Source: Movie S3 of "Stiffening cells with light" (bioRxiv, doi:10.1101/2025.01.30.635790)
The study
The authors hold living cells with a micropipette, press them against a flexible probe of known bending stiffness, and test whether exciting fluorescent probes inside the cells affects their mechanical properties.

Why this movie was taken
It compares an illuminated cell with a dark control in the "before-after" protocol. Two human CD4+ T cells, both loaded with DCFH-DA (a dye that becomes fluorescent when oxidised by reactive oxygen species), are shown side by side in transmitted light. In each panel, a stiff micropipette on the left holds the cell; on the right is the microindenter, a flexible micropipette ending in a glass bead. The pipette moves the cell against the bead until a preset force (0.4 nN for T cells) is reached, then withdraws; bead displacement gives the force. Each indentation is one numbered cycle. Between cycles 2 and 3 there is a 10-s period: left cell kept in the dark, right cell exposed to blue light. The snapshot accumulated over these 10 s is shown as a static image. 100x objective, room temperature; no scale bar visible in the frames supplied.

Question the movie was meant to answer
Does a T cell respond to indentation in the same way before and after the 10-s period, and do the illuminated and dark cells differ?

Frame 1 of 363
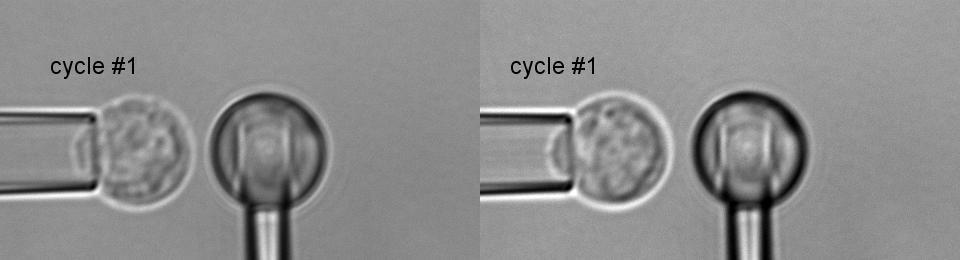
Each human CD4+ T cell resists deformation mainly through a thin actomyosin cortex beneath a reserve of folded membrane, with a large nucleus behind it that can add resistance as indentation deepens. In lymphocytes generally, cortical tension keeps the suspended cell round, while the viscous cytoplasm makes its response depend on time as well as force. Pressing the cell onto the bead to a preset 0.4 nN therefore tests how far the cortex and underlying contents yield, and withdrawal tests how well they recover.

Esterases inside cells normally trap DCFH-DA as DCFH, which oxidants convert to fluorescent DCF. Blue light could excite that DCF and generate further reactive species, which might alter actin, myosin or membrane. The dark cell carries the same dye, so it controls for loading, holding and repeated pressing.

At the start of cycle 1, both cells are still unloaded: a clear gap separates each from its bead. Their free surfaces are round, without visible blebs, consistent with an intact cortex under tension, while gentle suction draws a short tongue of each cell into the pipette. Their mottled interiors probably reflect nucleus and organelles, which transmitted light cannot separate reliably here. Neither cell has yet had the 10-s treatment, so this is the shared baseline.

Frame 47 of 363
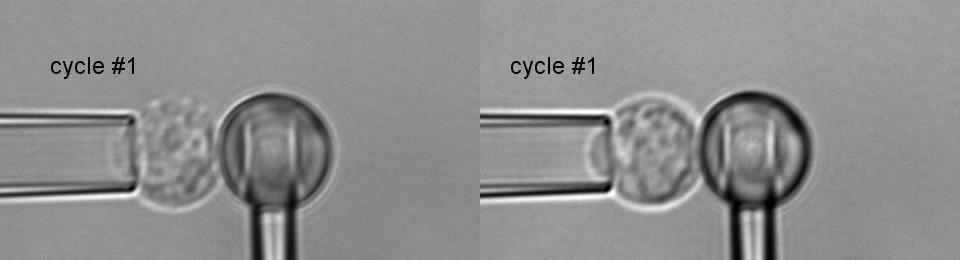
Both T cells are now carrying their first load, each yielding where its surface meets the bead while pushing back hard enough to bend the flexible probe. The dark control begins to push its bead about two-thirds of the way through the interval, the other cell somewhat later, so the control carries more load by the end. After contact, each cell shortens between pipette and bead and its rounded front flattens against the glass; about half of the pipette's advance goes into deforming the cell and half into moving the bead. The cortex is probably being bent and tensed at the contact, with the viscous cytoplasm adding resistance.

In the cell to be illuminated, the internal boundary behind the contact flattens too, so the load reaches beyond the cortex, perhaps to the nucleus, although transmitted light cannot establish that. Its mottled pattern stays recognisable, which argues against large-scale cytoplasmic flow. Neither tongue in the pipette visibly lengthens, so most of the deformation is on the bead side. The free surfaces stay smooth, without blebs. Any difference between the two cells here precedes treatment and reflects baseline variation and contact time.

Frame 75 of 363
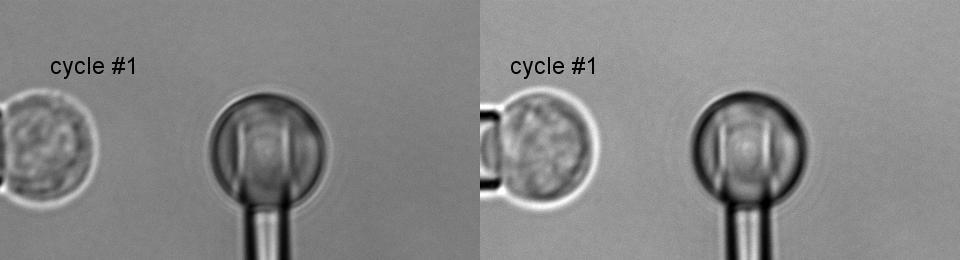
Both T cells give a largely elastic response to their first load, springing back once it is removed. The load first goes on building: the probe of the dark control nearly doubles its bending and that of the other cell more than doubles, until both reach a similar peak, as the preset force limit requires, and the pipettes reverse. The dark control clears its bead while the other cell still touches, with its probe nearly back at rest. That small difference in timing precedes illumination, so it is baseline or recording offset.

Both cells' fronts are round again soon after separation, probably because cortical tension pulls the surface back while the deformed interior relaxes. A slower residual viscous deformation could be too small to see here. Neither cell draws out a visible tether or drags its bead back beyond rest, so adhesion to the glass appears weak. In the cell to be illuminated, the aspirated tongue keeps nearly the same length through loading and release, and no blebs form, arguing against gross cortical damage. The sharper rims and altered mottling probably reflect focus during withdrawal rather than internal reorganisation.

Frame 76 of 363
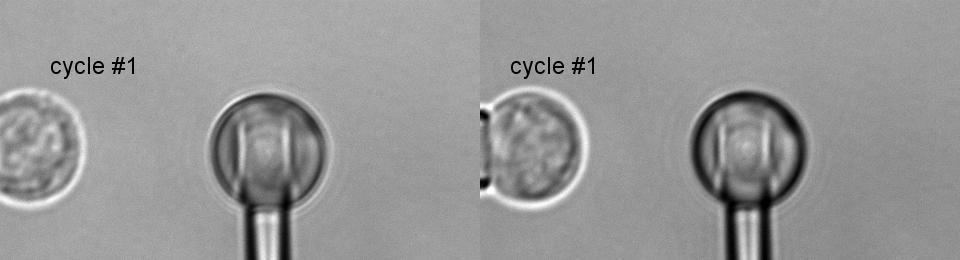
Neither T cell visibly changes mechanically in this single-frame step: both are unloaded and simply carried farther from their beads by the retreating pipettes. Each cell keeps its round front, and in the cell to be illuminated the same mottled pattern travels with the outline, so nucleus and organelles move with the cortex rather than flowing inside it. Both probes stay at rest, which means no force-bearing tether still links cell to glass; a very thin, weak one could escape transmitted light.

The visible shape recovery was therefore already complete, consistent with cortical tension restoring the surface quickly. Slower relaxation of cortex or cytoplasm may continue below what can be seen, and one frame is too short to test it. Both cells remain smooth and bleb-free, so they approach the next baseline indentation without gross damage from the first.

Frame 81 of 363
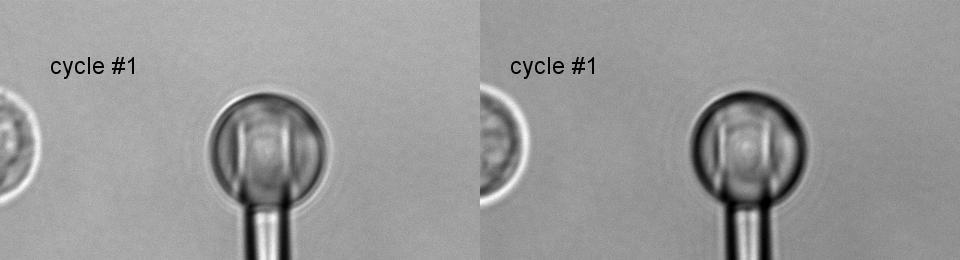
Neither T cell shows a new mechanical response. Both stay unloaded while their pipettes carry them steadily away from the beads, until only the front of each remains in view. The fronts keep the same curvature throughout, which strengthens the reading that visible recovery had already finished. Fluid drag during withdrawal is probably tiny beside the 0.4 nN indentation force, too weak to distort a cortex under tension.

In the cell to be illuminated, the mottled pattern beneath the surface keeps its arrangement as it moves, so nucleus and organelles travel with the cortex without visible flow. Both probes remain at rest as the gap widens, again arguing against a force-bearing membrane tether. The visible surfaces stay free of blebs, but the rear and aspirated tongue of each cell are now out of view, so slow creep into the pipette cannot be judged. Both cells are still in their untreated baseline.

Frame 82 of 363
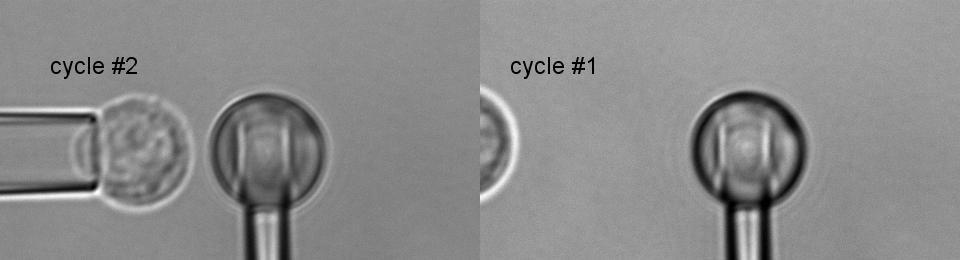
The dark-control T cell enters its second baseline indentation with its shape largely restored. It sits unloaded in front of the bead with a round front and no bleb or lasting dent where the glass pressed. Its sudden return is a cut between recordings, so the cell had an unshown rest in which cortical tension and slower viscous relaxation could both finish.

The rear of this cell is visible again, and its aspirated tongue is still a short, rounded cap. This argues against substantial creep into the pipette during cycle 1: the cortex probably balances the gentle suction. The cap looks smoother than the mottled body, perhaps because it holds mainly cytoplasm while the nucleus stays outside. The flank beside the pipette is slightly straightened, probably by that hold.

The cell to be illuminated is still withdrawing from cycle 1, its visible front round. The dark cell's lead is only recording timing, with neither treated yet.

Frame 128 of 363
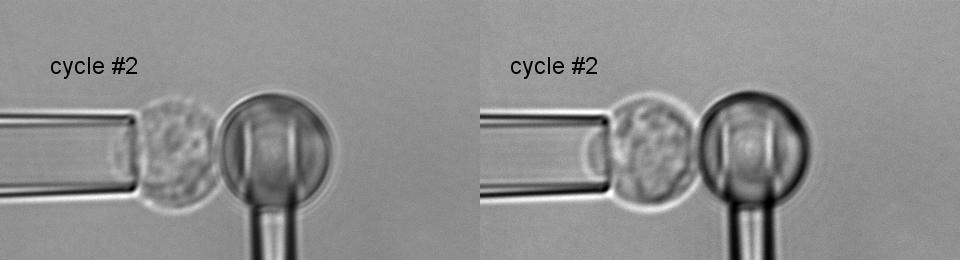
Both T cells are resisting a second baseline load much as they did the first, yielding at the bead while pushing the probe back. The cell to be illuminated returns for cycle 2 with a round front and a short, capped tongue in the pipette, so like the control it kept no visible dent or creep from cycle 1. The dark cell touches its bead first and is now more compressed, with its probe bent nearly twice as far; the other touches about nine frames later. This lag probably explains most of the difference, because once in contact each cell again passes a little under half of the pipette's advance to its probe. It is therefore not evidence that either cell is softer.

Neither tongue lengthens appreciably under load, so deformation stays mostly between pipette mouth and bead. In the cell to be illuminated, the dark oval body and pale patch near the pipette keep their places, arguing against bulk cytoplasmic flow; cortical tension and resistance from nucleus and cytoplasm probably share the load. No blebs form, so one earlier indentation has not grossly weakened either cortex.

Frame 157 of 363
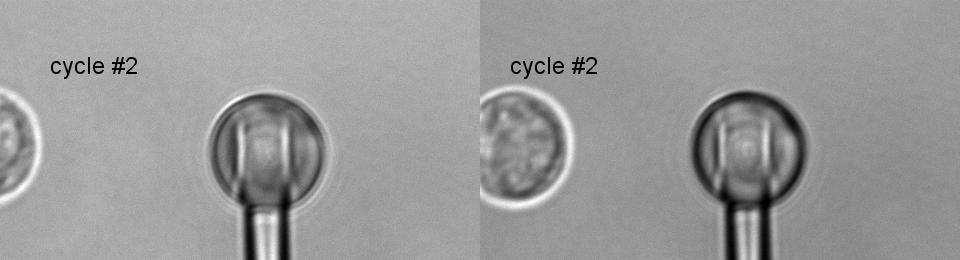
Both T cells complete their second baseline load and again rebound like largely elastic bodies. The load first builds well beyond its earlier level, most of all in the cell to be illuminated, which touched later and more than doubles its probe's bending; then each pipette reverses and the probe returns to rest. The dark cell separates first, keeping its recording lead. In the cell to be illuminated, the front is already rounded when it has barely cleared the bead, so most recovery keeps pace with unloading, probably because cortical tension restores curvature quickly.

In the dark cell, a rounded inner boundary, perhaps the nuclear edge, lies behind a paler rim at the front, and a small ring-like structure beside it keeps its place during withdrawal. The organelles therefore do not visibly flow. Neither cell blebs or pulls a visible tether, and the tongues remain short while in view.

Two loads thus produced no gross fatigue. In the cell to be illuminated, the relation between shortening and probe bending in cycle 2 nearly retraces that of cycle 1, so it enters the treatment with a repeatable baseline; the dark cell varies somewhat more between its two loads.

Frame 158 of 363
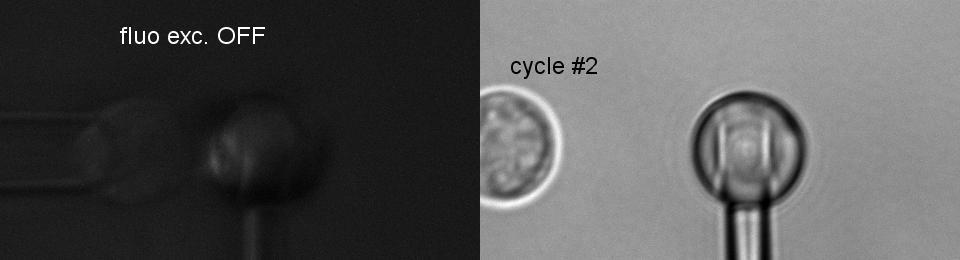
The dark-control T cell has entered its 10-s rest without excitation, so any DCF it contains is not being driven and should produce no light-dependent oxidants. The cell is faintly outlined, but so are the glass pipette and bead, so this is residual background light rather than dye fluorescence. The missing DCF signal therefore says nothing about how much oxidised dye or ROS the cell holds; normal metabolism may still be oxidising some DCFH.

The cell is back near its bead, still held, with a rounded outline and a short, capped tongue in the pipette, consistent with cortical tension still balancing the suction. Any slow viscous relaxation during the rest is hidden, because the 10 s are shown as one static image, and this dim view could miss small blebs.

The cell to be illuminated is still withdrawing from cycle 2, round and smooth, and has not yet been exposed. The two cells have not yet diverged biologically; they are at different steps of the protocol.

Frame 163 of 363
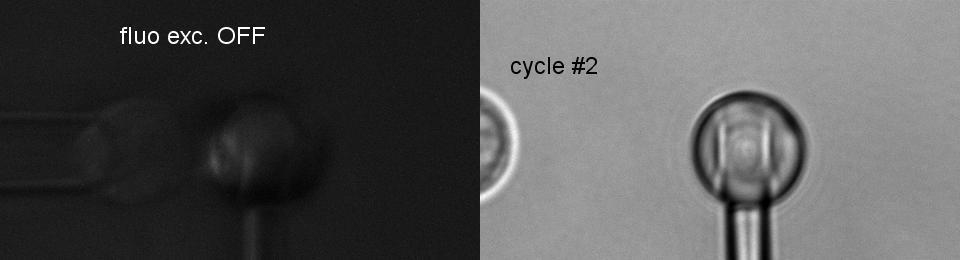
Neither T cell shows a new mechanical response. The cell to be illuminated rides its pipette away from the bead, then stops, its withdrawal from cycle 2 apparently finished. Its front keeps the same smooth curvature while moving and after halting, so cortical tension had already restored the visible shape and neither fluid drag nor the stop measurably distorts it. A dark streak and pale patch just behind the front keep their spacing from the rim, so the organelles travel with the cortex and do not slosh forward when the cell stops. The probe stays at rest, again giving no sign of a force-bearing tether.

This is the last untreated state seen for this cell, bleb-free at the front, though its rear and tongue are out of view. The dark control's unchanging appearance is the static image of its 10-s rest, so it cannot show whether the cell crept, relaxed or stayed still.

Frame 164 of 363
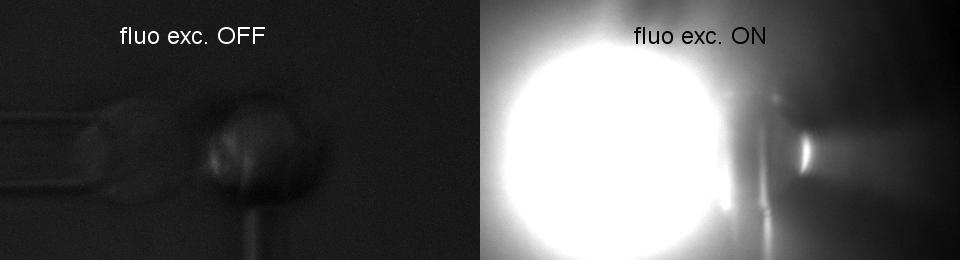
The T cell on the illuminated side now receives its blue-light dose, and it proves to be full of excitable DCF: esterases have trapped the dye inside, and oxidants have turned at least part of it fluorescent. The emission accumulated over 10 s saturates a disc wider than the cell, so this is glare and not swelling, and it hides the cortex, nucleus, tongue and any bleb. The nearby bead gathers some of that light into a small bright crescent on its far side.

Because all 10 s are summed, the signal cannot separate oxidation already present from oxidation driven by the light itself. In other work, blue light photo-oxidises DCFH and excited DCF can generate superoxide and peroxide, a self-amplifying loop. Such oxidants are probably forming throughout the cytoplasm, within reach of actin, myosin and membrane lipids, but no mechanical effect is visible yet. The dark control's static image is unchanged, so treatment now separates the two cells.

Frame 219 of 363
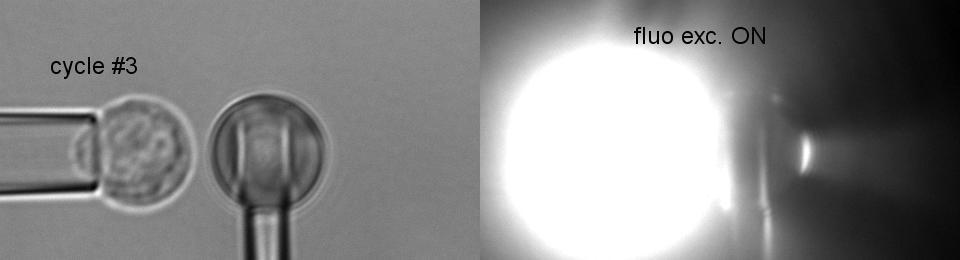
The dark-control T cell comes out of its 10-s rest with its shape maintained and stands ready for cycle 3, so neither the dye it carries nor two earlier loads plus the pause have visibly weakened it. It is unloaded just short of its bead, with a round front and no dent or bleb. Its aspirated tongue is still a short, rounded cap, which suggests that cortical tension kept balancing the suction through the rest. This fills in what the dim rest image could not show: no bleb or substantial creep persists afterwards, though a transient one could have been missed. The granular interior now stands out more, probably through focus or slight cell rotation rather than reorganisation.

The illuminated cell is still represented by its unchanging 10-s image. The constant DCF glare therefore does not show steady oxidation or absence of bleaching, and any oxidant effect on cortex or membrane remains hidden until transmitted light returns.

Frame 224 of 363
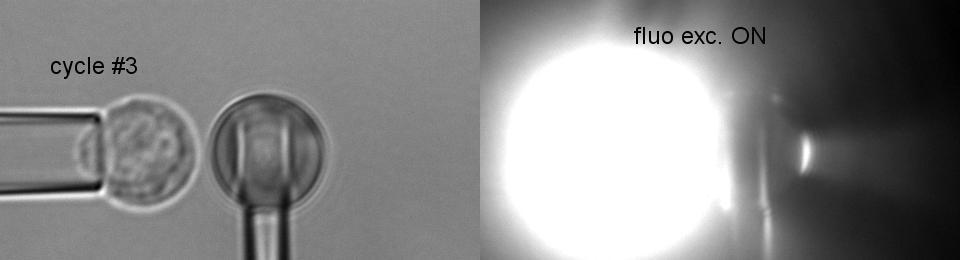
The dark-control T cell makes no new mechanical response; its pipette is carrying it toward the third load, and it remains unstressed. The gap to the bead narrows slightly while the probe stays at rest, so cell and glass are not yet exerting measurable force on each other. The front keeps its curvature, and the tongue advances with the pipette mouth without lengthening, as expected if cortical tension still balances the suction.

A small ring-like structure near the front, perhaps a vesicle or nuclear detail, keeps its place among the surrounding granules. The nucleus and organelles therefore move with the cortex, and the cell is not visibly rolling in its hold during this approach. This makes the coming contact a fair comparison with the dark cell's earlier loads.

The illuminated cell's summed DCF image is unchanged and adds nothing about its oxidation or mechanics.

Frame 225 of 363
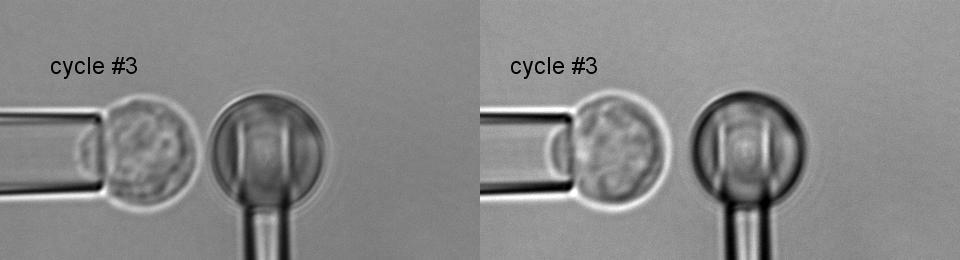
The illuminated T cell has come through its 10-s blue-light dose without visible collapse. Transmitted light returns for cycle 3 and shows it unloaded before its bead, still round, with a continuous smooth rim and no bleb. This confirms that the large DCF disc was glare rather than swelling. A short, rounded tongue remains in the pipette, so the cortex still withstands the suction. A severe loss of tension would probably have let the cell creep further inward, while strong contraction might have pulled the tongue out or produced blebs.

Its interior remains mottled, which argues against gross lysis. Oxidants could still have altered actin crosslinking, myosin activity or membrane lipids without changing the resting outline, so normal shape does not mean unchanged stiffness; the coming indentation tests that.

The dark control is essentially unchanged and closer to contact, a lead set by recording timing rather than by a cellular response.

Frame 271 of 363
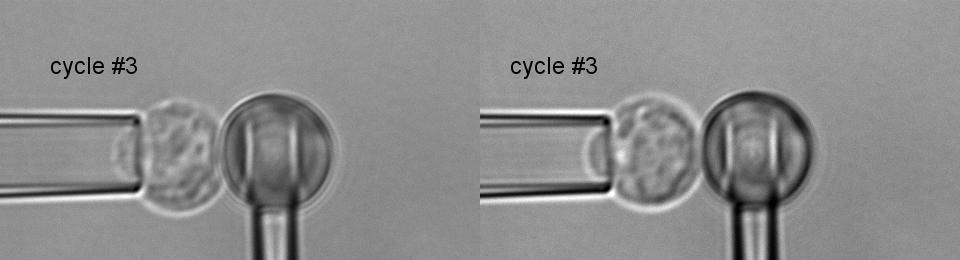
After its blue-light dose, the T cell has become markedly stiffer, both than the dark control and than it was itself. It meets its bead after the same pipette travel as in cycles 1 and 2, so its resting length has not changed, but once in contact it passes about 73% of the pipette's advance to the probe, against 46–50% before the light. For the same probe bending it shortens little more than a third as much as at baseline. The probe is the same throughout, so this before–after comparison does not depend on knowing its stiffness. The dark cell still absorbs more than half of the advance by flattening, as at baseline.

In the illuminated cell, the front and the internal boundary behind it flatten only a little, while the pale patch near the pipette and the short tongue keep their form. No bleb appears. An unchanged resting length and tongue argue against a strong myosin contraction, though a modest one could be missed. Oxidants from excited DCF have probably crosslinked proteins in the cortex, cytoplasm or nucleus. In other cells, oxidants stiffen the cortex through actin polymerisation, about twofold after drug treatment [PMC12342840]; the movie cannot separate these possibilities.

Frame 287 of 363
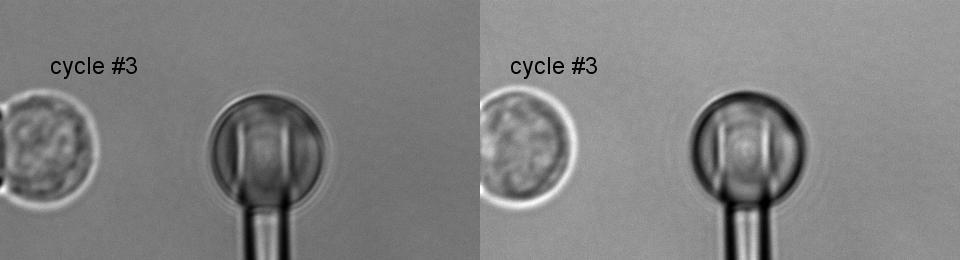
Both T cells spring back from the third load, so whatever stiffened the illuminated cell has left it elastic rather than brittle. Both probes peak almost together and at similar bending to the earlier cycles; the dark one swings back a frame ahead. The illuminated cell touched later, so it reached its force limit in little more than half as many frames of contact. At that peak it had been indented only about a third as deeply as in its own cycles 1 and 2. In a simple spherical-contact estimate, this is roughly a fivefold rise in stiffness, whereas the dark cell's third load stays within its own earlier spread.

In the illuminated cell, the rim and the dark boundary beneath it are smoothly rounded after separation, the tongue keeps its length while in view, and the mottling near the pipette mouth stays recognisable. The surface is therefore probably still being restored by cortical tension or stored elasticity, without gross membrane or cortex failure. Neither cell blebs, and both probes stop at rest without being dragged backwards, so no strong bond to the glass shows in this contact. Rapid recovery also argues against mostly viscous resistance, but cannot separate a tighter cortex from a stiffer nucleus or cytoplasm.

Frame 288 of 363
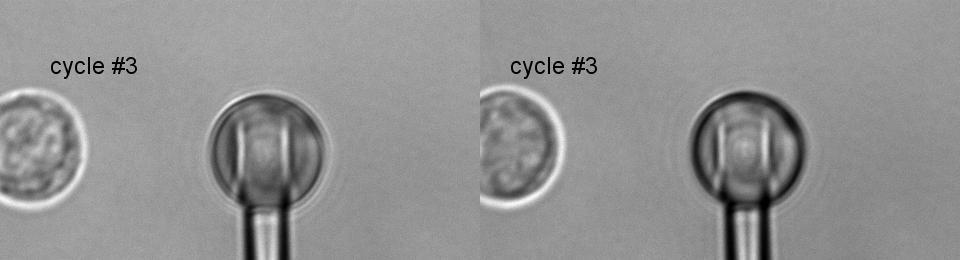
Neither T cell shows a new mechanical response in this single-frame step: both are unloaded and ride their retreating pipettes away from the beads by similar small distances. Each front keeps its curvature. In the dark control, the pale ring-like structure and the dark patches beneath the rim keep their spacing, so its organelles travel with the cortex without visible flow. Its brighter rim follows a change in overall illumination, so it does not indicate a change in the cortex.

The illuminated cell's visible front is just as smooth and free of blebs, so the oxidants probably made during exposure have not produced delayed blebbing or a visible loss of tension here. Both probes stay at rest, again giving no sign of a force-bearing tether. Withdrawal applies almost no load, so this step neither strengthens nor weakens the case for stiffening, and the tongues are out of view, so creep cannot be judged.

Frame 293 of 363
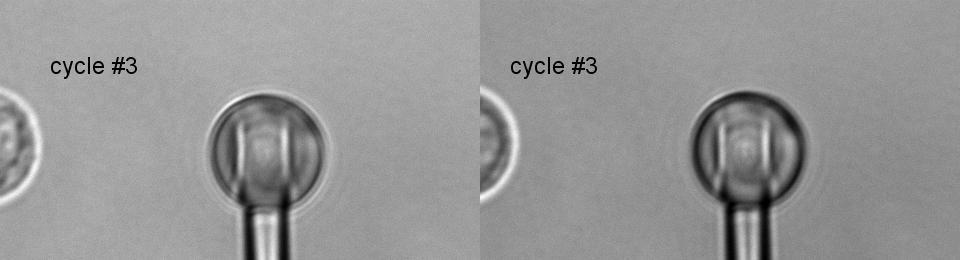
Neither T cell shows a new mechanical response. Both ride their pipettes steadily away from the beads and then stop almost together, unloaded, at the end of the third withdrawal. The illuminated cell's front keeps the same smooth curvature while moving and after the halt. The dark streak and pale patch behind its rim hold their spacing and do not surge forward when it stops. Its organelles are therefore still carried along with the cortex, as they were before the light, so the oxidants probably formed during exposure have not visibly fluidised the interior or detached the membrane in the part still in view.

Both probes stay at rest, again giving no sign of a force-bearing tether. Because moving through fluid loads the cells so weakly, this similar behaviour does not count against the apparent stiffening; only another indentation can show whether that persists or grows. The rear of each cell and its tongue are out of view, so delayed creep or blebbing there cannot be excluded.

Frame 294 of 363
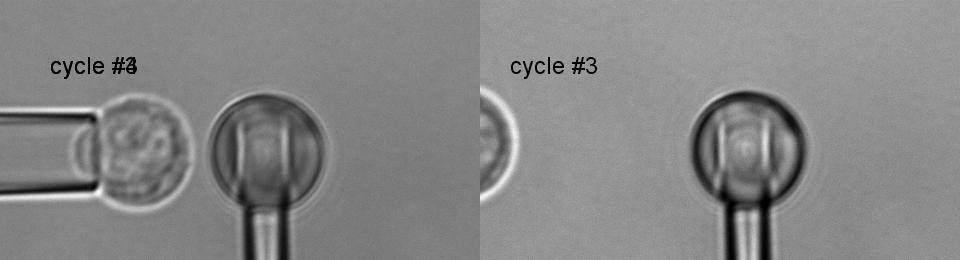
The dark-control T cell returns for its fourth load with its shape restored, so three indentations and a pause have not visibly worn down its cortex. The jump back is a cut between recordings, and slower relaxation may have continued unseen. The cell now stands unloaded just short of its bead, with a round front and no lasting dent or bleb.

Its rear, out of view during withdrawal, is visible again: the aspirated tongue is still a short, smooth cap, so no substantial creep into the pipette remains after cycle 3. Cortical tension is probably still balancing the suction. The mottled nucleus and organelles remain outside the mouth. This steadiness makes repeated pressing or holding alone a less likely cause of the illuminated cell's apparent stiffening.

The illuminated cell is unchanged at the end of its withdrawal, so whether that stiffening persists is still untested.

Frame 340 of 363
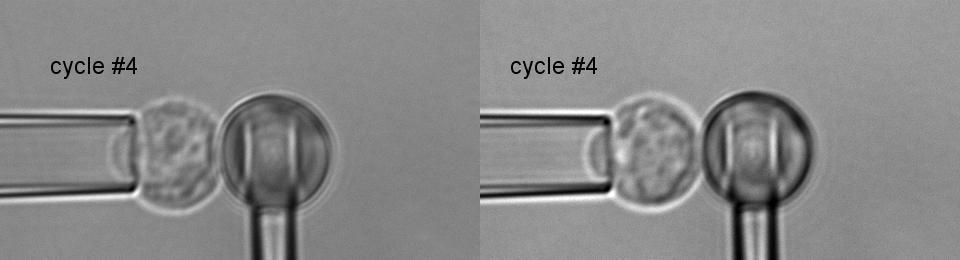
The illuminated T cell's stiffness persists unchanged into its second load after exposure, with the light now off. It returns for cycle 4 round and bleb-free, meets its bead after the same pipette travel as in every earlier cycle, and then passes about three-quarters of the pipette's advance to the probe. So far its shortening against probe bending retraces cycle 3, so the change neither fades nor measurably grows between these two loads. It shortens by only a few per cent of its diameter, while the dark control shortens visibly more and still gives a little over half of the advance to its own deformation.

Oxidants themselves are mostly short-lived, so a lasting change probably reflects oxidised or crosslinked proteins rather than continuing oxidant production; sustained myosin activation is possible, but the unchanged resting length and tongue give it no support. A stiffer nucleus or cytoplasm remains possible. The front and the boundary beneath it flatten modestly, and the dark oval body and pale patch near the mouth keep their places, so there is no bulk flow. Neither tongue clearly lengthens.

The dark cell's response stays within its own baseline range, so repeated pressing alone is an unlikely cause.

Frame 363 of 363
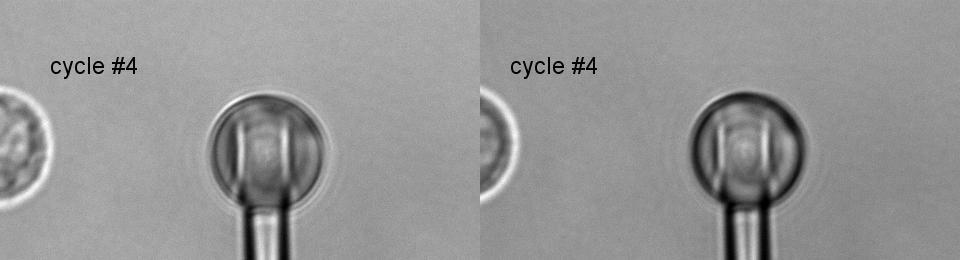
The illuminated T cell comes off its fourth load stuck to the bead. When its pipette reverses after frame 344, the bead follows it backwards past rest, reaching about four times its displacement at peak load by frame 354, then springs back in a single frame. The pipette withdraws at its usual speed, so this is a pull on the probe. A clear gap of about a third of a cell diameter opens meanwhile, so a strand too thin to see must bridge it, probably a membrane tether or a bundle of them. If the probe bends linearly, the pull nears 1.7 nN; starting one neutrophil tether takes about 45 pN [PMC8230032], so cytoskeleton or crosslinked material probably reinforces it.

The pull draws the aspirated tongue almost wholly out of the pipette and stretches the cell by about a tenth. When the link fails, the cell recoils toward the pipette, round and bleb-free, so it withstands tension and stays elastic.

The dark cell is still loading until about frame 347, then releases without dragging its bead. Photo-oxidation may have made the illuminated surface sticky, but cycle 3 showed no such bond, so a chance adhesion remains possible. The stiffness itself matches cycle 3. This pair cannot separate dye excitation from blue light alone; an illuminated, dye-free cell would be needed.

